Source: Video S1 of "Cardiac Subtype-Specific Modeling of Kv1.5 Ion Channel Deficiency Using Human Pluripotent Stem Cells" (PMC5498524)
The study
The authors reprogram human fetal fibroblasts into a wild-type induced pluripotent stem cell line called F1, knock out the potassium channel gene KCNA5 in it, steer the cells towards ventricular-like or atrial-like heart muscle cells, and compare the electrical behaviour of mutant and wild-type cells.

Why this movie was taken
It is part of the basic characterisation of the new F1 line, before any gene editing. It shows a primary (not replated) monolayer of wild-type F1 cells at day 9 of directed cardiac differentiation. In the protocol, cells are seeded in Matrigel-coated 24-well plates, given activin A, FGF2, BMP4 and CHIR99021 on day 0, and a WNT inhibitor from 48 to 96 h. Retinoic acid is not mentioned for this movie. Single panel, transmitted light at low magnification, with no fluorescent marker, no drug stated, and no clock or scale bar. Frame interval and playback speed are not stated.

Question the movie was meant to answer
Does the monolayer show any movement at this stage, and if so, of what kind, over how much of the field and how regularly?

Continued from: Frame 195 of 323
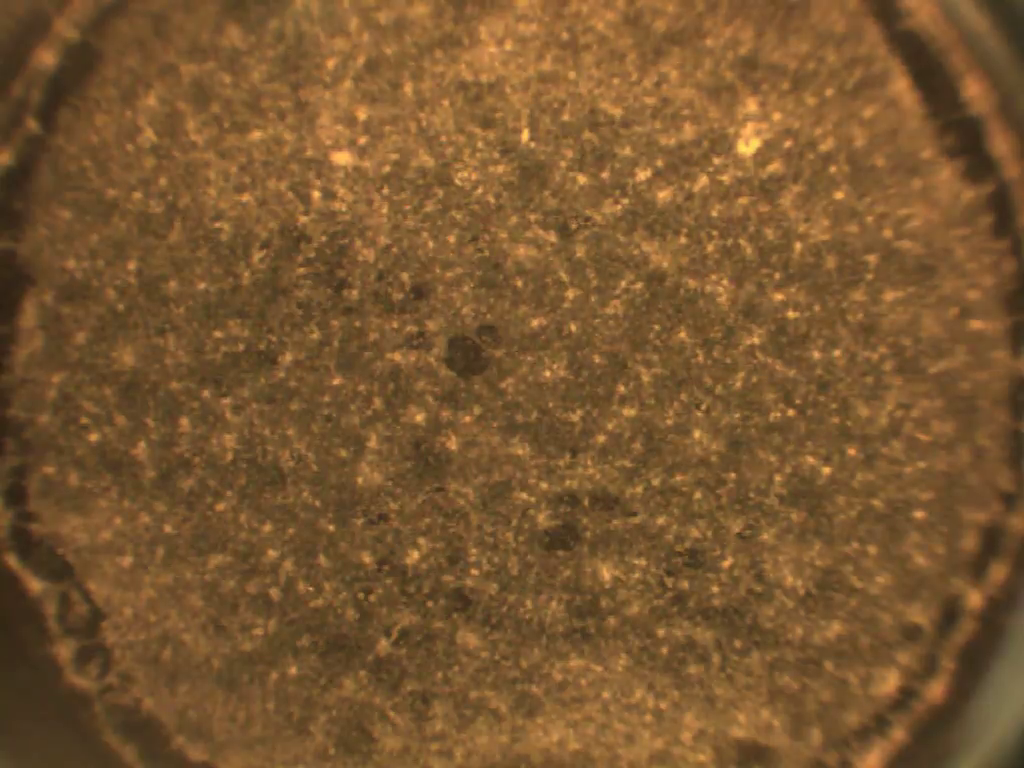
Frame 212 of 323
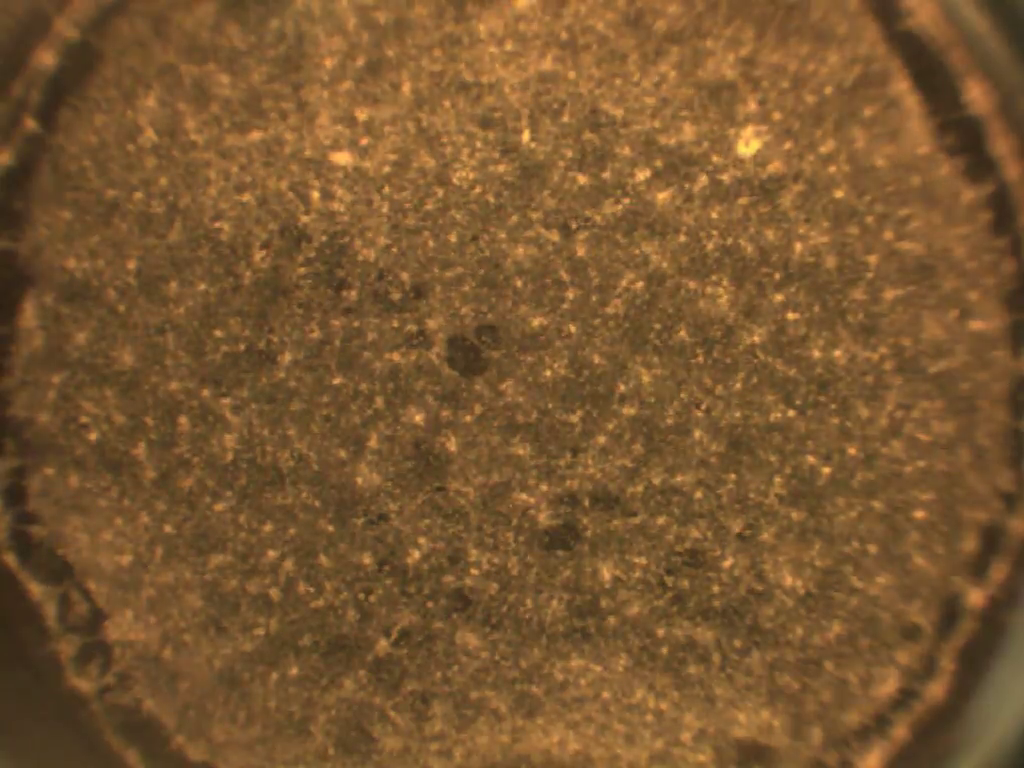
The fronts keep advancing, by about a third of their spacing, across nearly the whole layer. The clump and nearby texture sharpen part-way through as the next front passes; one step looks larger than the others because a camera image is missing there, so the front covers two steps at once. The cells themselves do not hesitate or surge.

Activity is not equal everywhere. The change of brightness is strongest around the bright clump and at a patch beside the wall strands, and weakest in a zone by the margin opposite the clump, where the fronts become faint and disordered. Strong areas may hold thicker or looser muscle that can deform more, while the weak zone may contain fewer cardiomyocytes, more non-muscle cells or firmer attachment, so that an impulse arriving there moves little or fails. Transmitted light cannot tell a poorly contracting patch from an unexcited one.

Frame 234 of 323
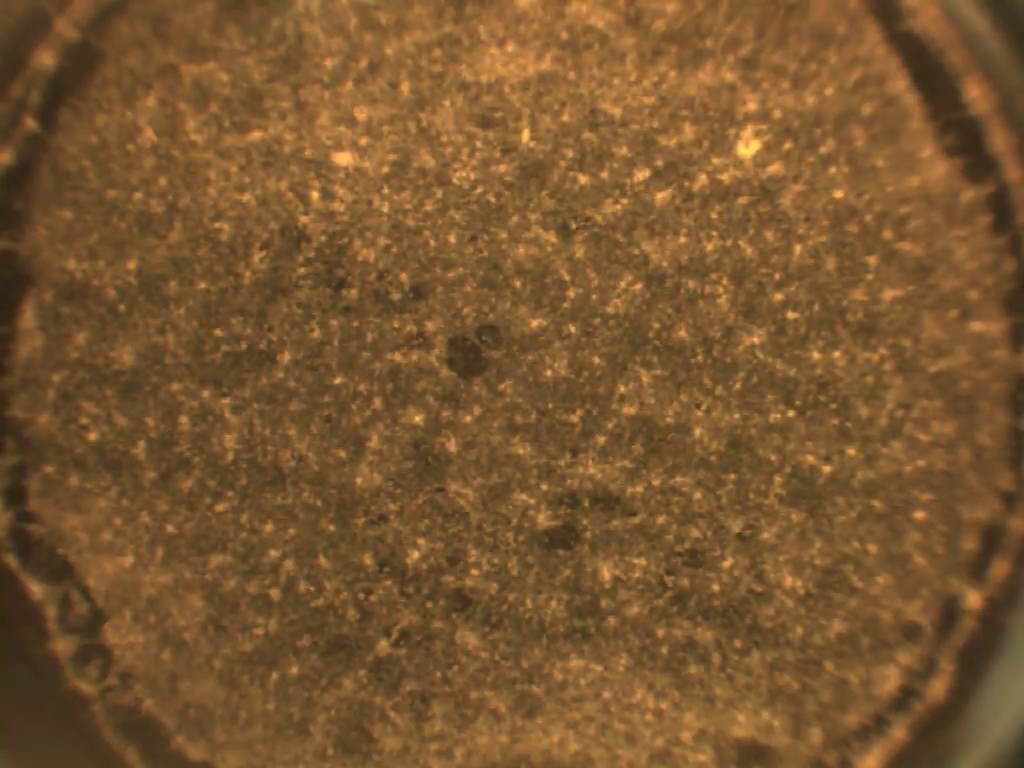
The sheet keeps conducting, with fronts advancing by just under a third of their spacing along the same curved paths. The clump's outline and nearby patches change because a front moves through them, while the dark pair and wall strands shift so slightly that their spacing looks fixed.

The culture surface probably hides most of the mechanical work. Cells gripping a thin matrix coat over rigid plastic can load their adhesions with little shortening, and here they also pull against neighbours that are relaxing. In other human cardiomyocyte monolayers, attachment to glass or plastic distorts the contraction into complex local movements, which nearly vanish once the sheet is detached (PMC9299844). So the tiny displacement says more about the anchorage and the staggered timing than about absent muscle. How much force the cells make is not reported by these frames.

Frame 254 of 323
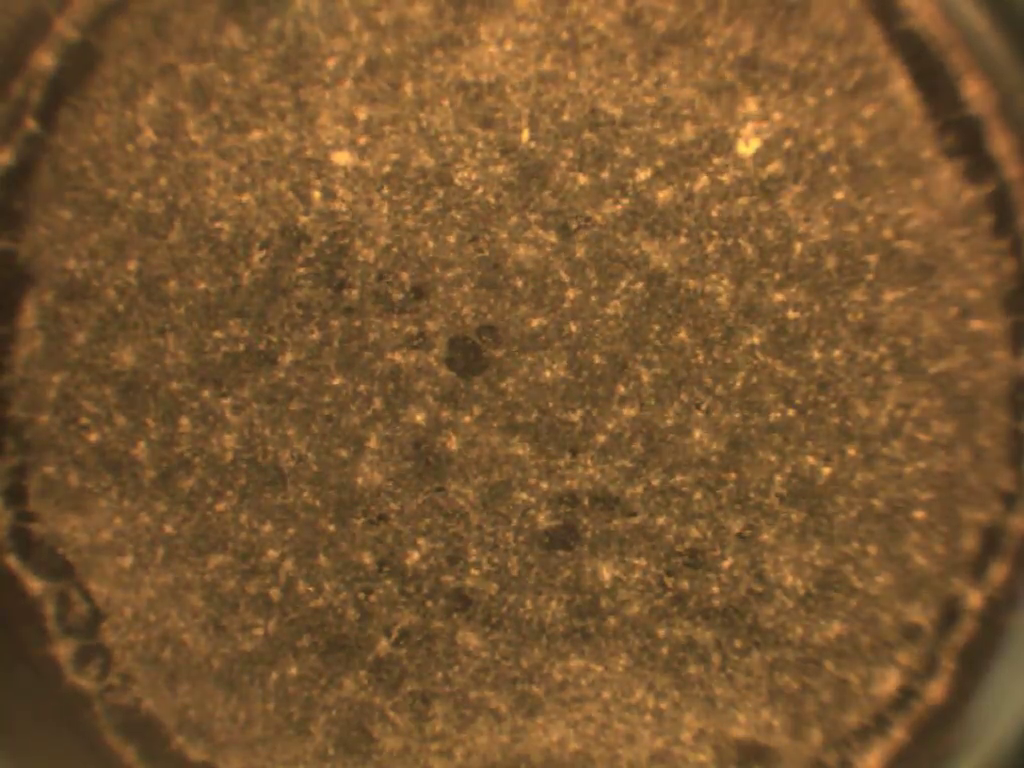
The sheet completes its fourth cycle at about the end of this interval, and the fronts advance by a third of their spacing as before. The change at the clump and in the fine texture is another passage. After four cycles the fronts retrace the same lines, including the V where two sets of them meet, so the source and the conducting paths have stayed in place.

Such steadiness says little about Kv1.5 itself. In human heart, the current through that channel mainly speeds early repolarisation in atrial cells and is small in ventricular ones; it does not start the beat. Without retinoic acid these cells would probably lean ventricular. The spacing of the fronts depends instead on conduction speed and the interval between waves, hence on available sodium and calcium current, coupling and recovery. Any later comparison of subtypes would have to take into account that a sheet driven by travelling waves is not beating at a simple pacemaker rate.

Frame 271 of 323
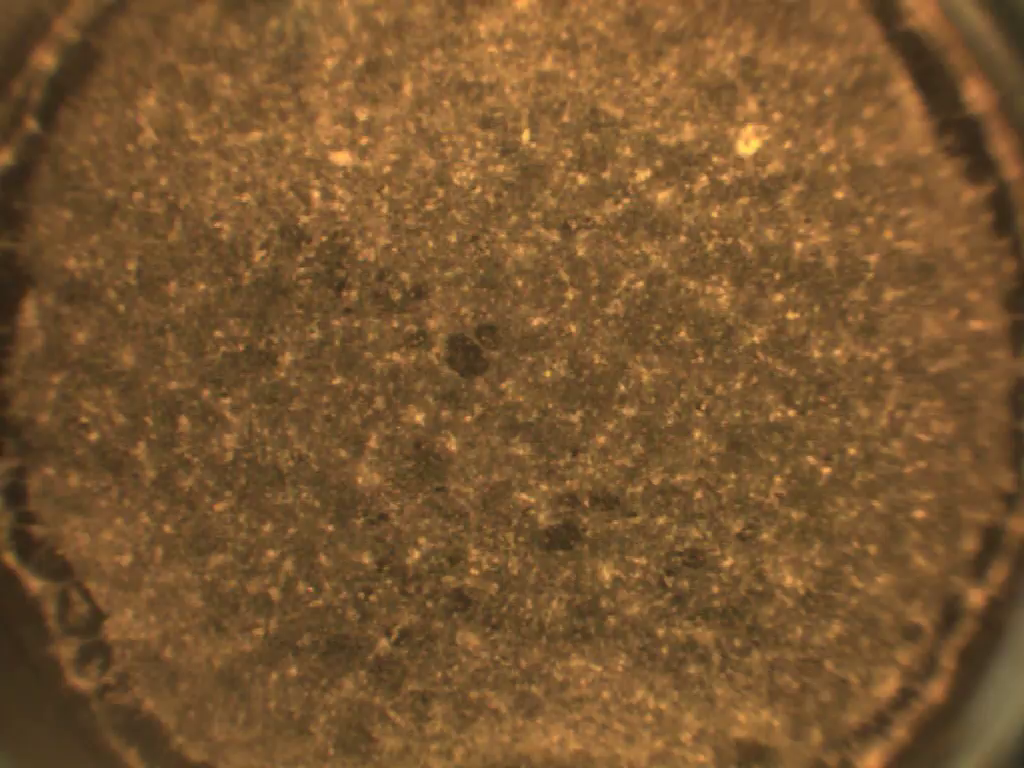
The fronts advance by nearly a third of their spacing, and the softening across the layer at the very end is not a twitch. At that moment the video is refreshed and a camera image is skipped, so the fronts jump by nearly twice the usual step and the clump, dark pair and margin are redrawn together. Their new positions are where steady travel would have put them.

A real beat of the whole sheet would bring all cells into the same state at once. Here bright and dark bands still alternate from one margin to the other, so cells a millimetre apart, if the well is about 16 mm wide, are in step while those half-way between are at the opposite stage. Coupling makes this order but cannot make the layer simultaneous, because the impulse takes many cycles to cross the well. In a heart chamber that arrangement would pump poorly, since opposing regions would cancel; in a dish it shows only that excitation is being relayed.

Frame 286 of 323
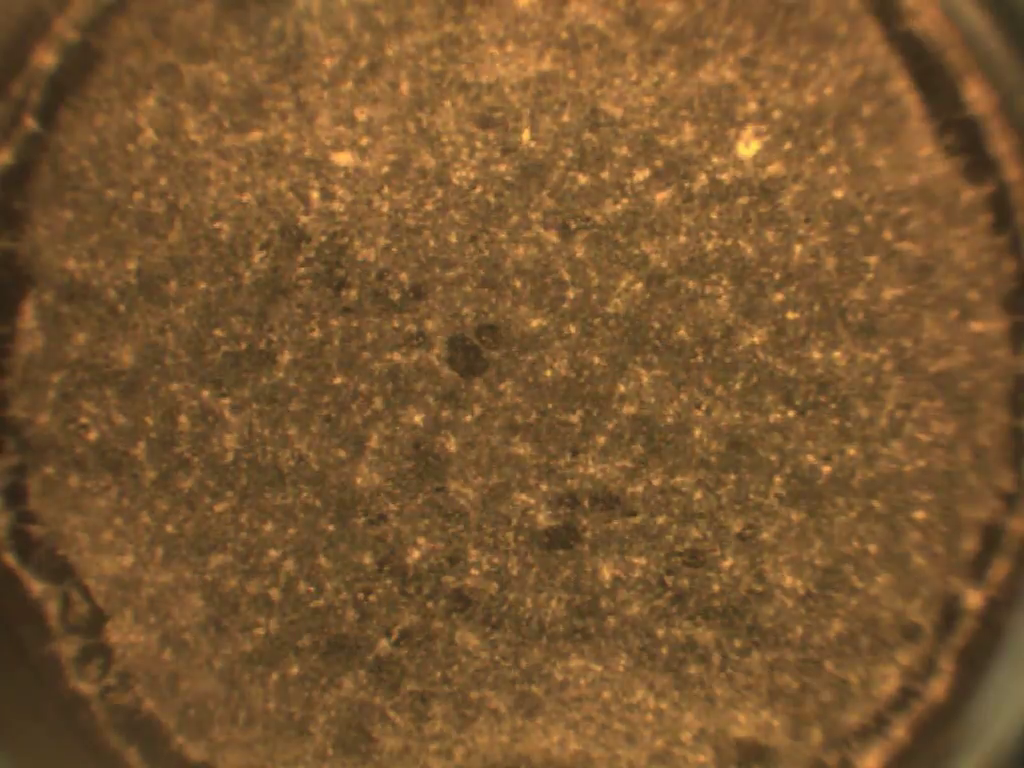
The sheet continues its cycle, with fronts advancing by about a quarter of their spacing in this shorter interval. The final change, when the smaller dark body looks flatter and the lower strands look reshaped, again coincides with a missing camera image, so two steps of ordinary travel appear as one. The fronts remain in sequence before and after, and there is no separate twitch.

The strands themselves do respond. Where the sheet is loosely held at the wall, strands and the cells beside them sway slightly in time with the fronts, as expected if tensing muscle tugs on a compliant edge and then lets go. That link between travelling bands and movement of a passive structure is among the better evidence here for mechanical contraction rather than an optical change alone. The tug is small and brief because only the narrow band of cells arriving at the margin is active at any moment.

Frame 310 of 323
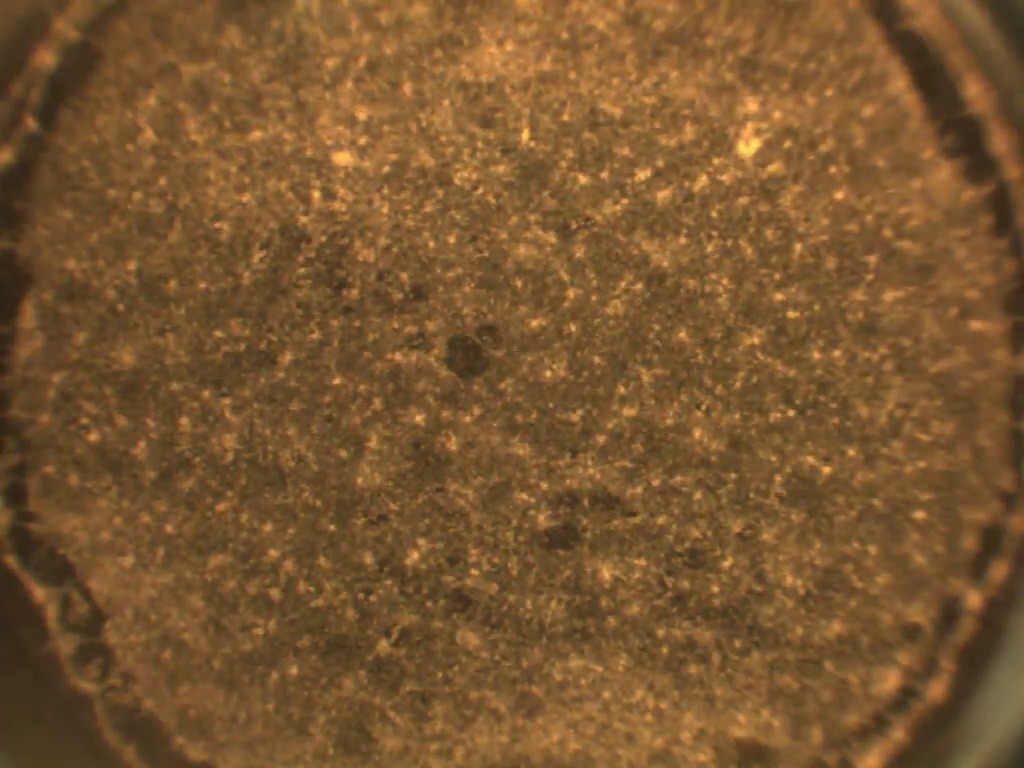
The fronts advance by nearly a third of their spacing, and the dark pair's changing outline fits one passing beneath it and leaving. The strong bands near the clump and the weaker ones toward the opposite margin keep their order. At the strand-bearing margin, the movement now differs somewhat from its earlier swing, perhaps because a strand or bubble has settled differently; the rest of the sheet does not share this change, so the rhythm of the layer is unaffected.

Recovery after each front is probably passive. As calcium falls, cross-bridges detach, and titin, the matrix and stretched neighbours return the cell to its shape. Here the neighbours ahead are starting to tense while those behind relax, so recoil travels as a band as well, and no common return of all landmarks should be expected. What the frames report is movement and refraction; calcium, voltage and sarcomere shortening remain inferred.

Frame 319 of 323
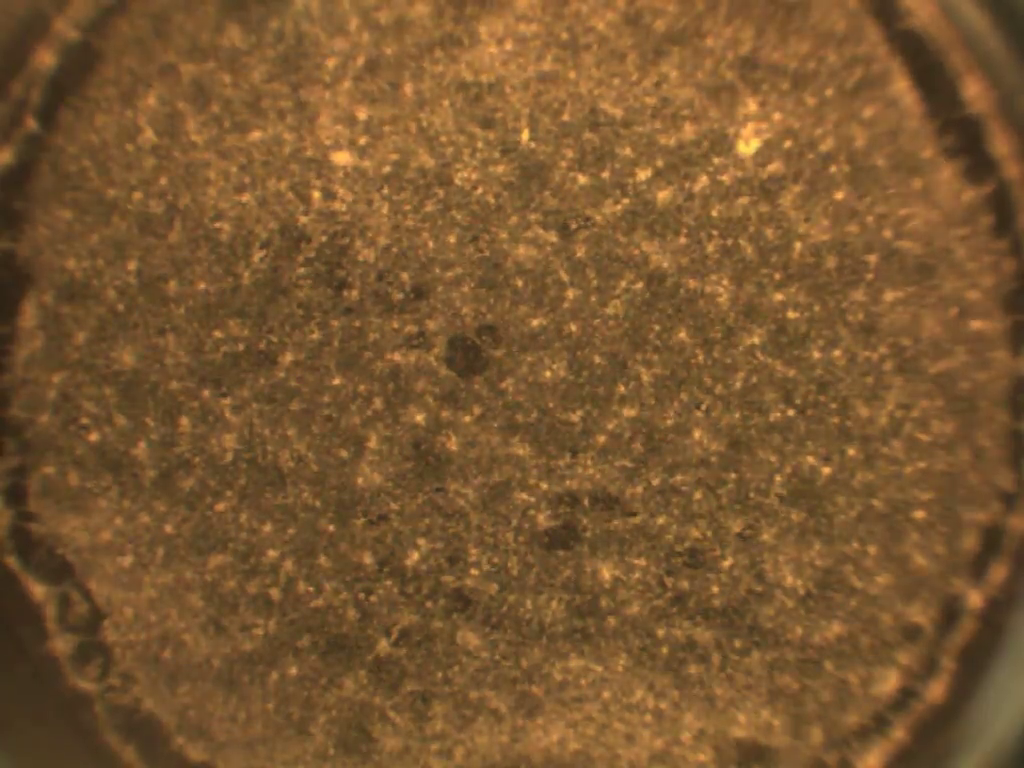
The sheet ends still active: the fifth cycle has just been completed and the fronts advance by another sixth of their spacing in these last frames. The clump, dark pair and strands keep their spacing only because the movement they share is tiny.

Over the whole movie the layer has therefore carried just over five cycles of regular waves, about one every 62 frames, over most of the visible sheet. Cells are locally coupled and are driven repeatedly, yet never contract as one. The driving region lies toward the bright clump, and re-entry around small broken fronts there is the likeliest cause, with a pacemaker group near or beyond the edge of view as the alternative. Calcium or voltage imaging would separate these, by showing whether a front circulates without interruption or starts afresh from a spot. The same recording would show whether the faint zone by the opposite margin is unexcited or simply does not move.

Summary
Activin A, BMP4 and CHIR99021 push human iPSCs into mesoderm, and later WNT inhibition turns that mesoderm toward heart muscle. At day 9 the wild-type cells form a dense layer that is already active. Faint bands of altered brightness, with very small shifts of cell texture, travel across it without stopping. The likeliest process is a wave of excitation passed through gap junctions, each cell tensing as it is reached and relaxing as calcium is cleared. Voltage, calcium and cell identity are not measured.

Times are frame numbers, as there is no clock. Bands are already moving between frames 2 and 14. Regions return to their starting state near frames 67, 129, 194, 253 and 314, so just over five cycles are seen. Every interval shows the same steady advance along the same paths. Abrupt texture changes near frames 91, 181 and 271 are video refreshes; larger steps near 46, 111, 139, 207, 271 and 286 fit missing camera images. None is a twitch of the whole sheet.

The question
Yes, the monolayer moves, but as travelling waves rather than a single synchronous beat. The rhythm accounts for most of the change in about nine-tenths of the central well; it is weakest by the margin opposite the bright clump and absent outside the well. The cycle is regular, about 62 frames, with no progressive drift, and there is no clear rest between passages. At 60 frames per second that would be about one per second, at 30 about one every two; the true rate is unknown. Some ten fronts lie on the sheet at once, so opposing regions largely cancel and landmarks move by about a thousandth of the well's width or less. This shows widespread coupling, and makes coordinated contraction likely, though the trace is optical. By contrast, the replated atrial-like cultures filmed in the same study twitch in large patches with rests between.

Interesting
1. Between the bright clump and the central dark pair, fronts have free ends that stay in place, and activity seems to turn around them. This suggests self-sustaining re-entry, as seen spontaneously in rat heart-cell layers on glass (PMC4452796). Confidence is moderate, because reversed optical contrast could mimic a broken front and a pacemaker at the edge is possible. Map calcium or voltage, then give one strong pacing pulse: re-entry should stop, a pacemaker should resume.

2. The fronts are about a twelfth of the well apart, a little over 1 mm if the well is 16 mm wide. Conduction is then probably well below 1 cm per second, against about 5 cm per second in older human atrial-like sheets (PMC5509676). Confidence is moderate. Block sodium, then calcium channels, and stain connexin 43.

3. Two sets of fronts meet along a fixed V between the dark pair and the strand-bearing margin, and do not cross. Mutual extinction in refractory tissue is the simplest reading, and it argues against ripples in the medium. Confidence is moderate to high. Ablating the cells beside the line should let one set of fronts through or shift the V.

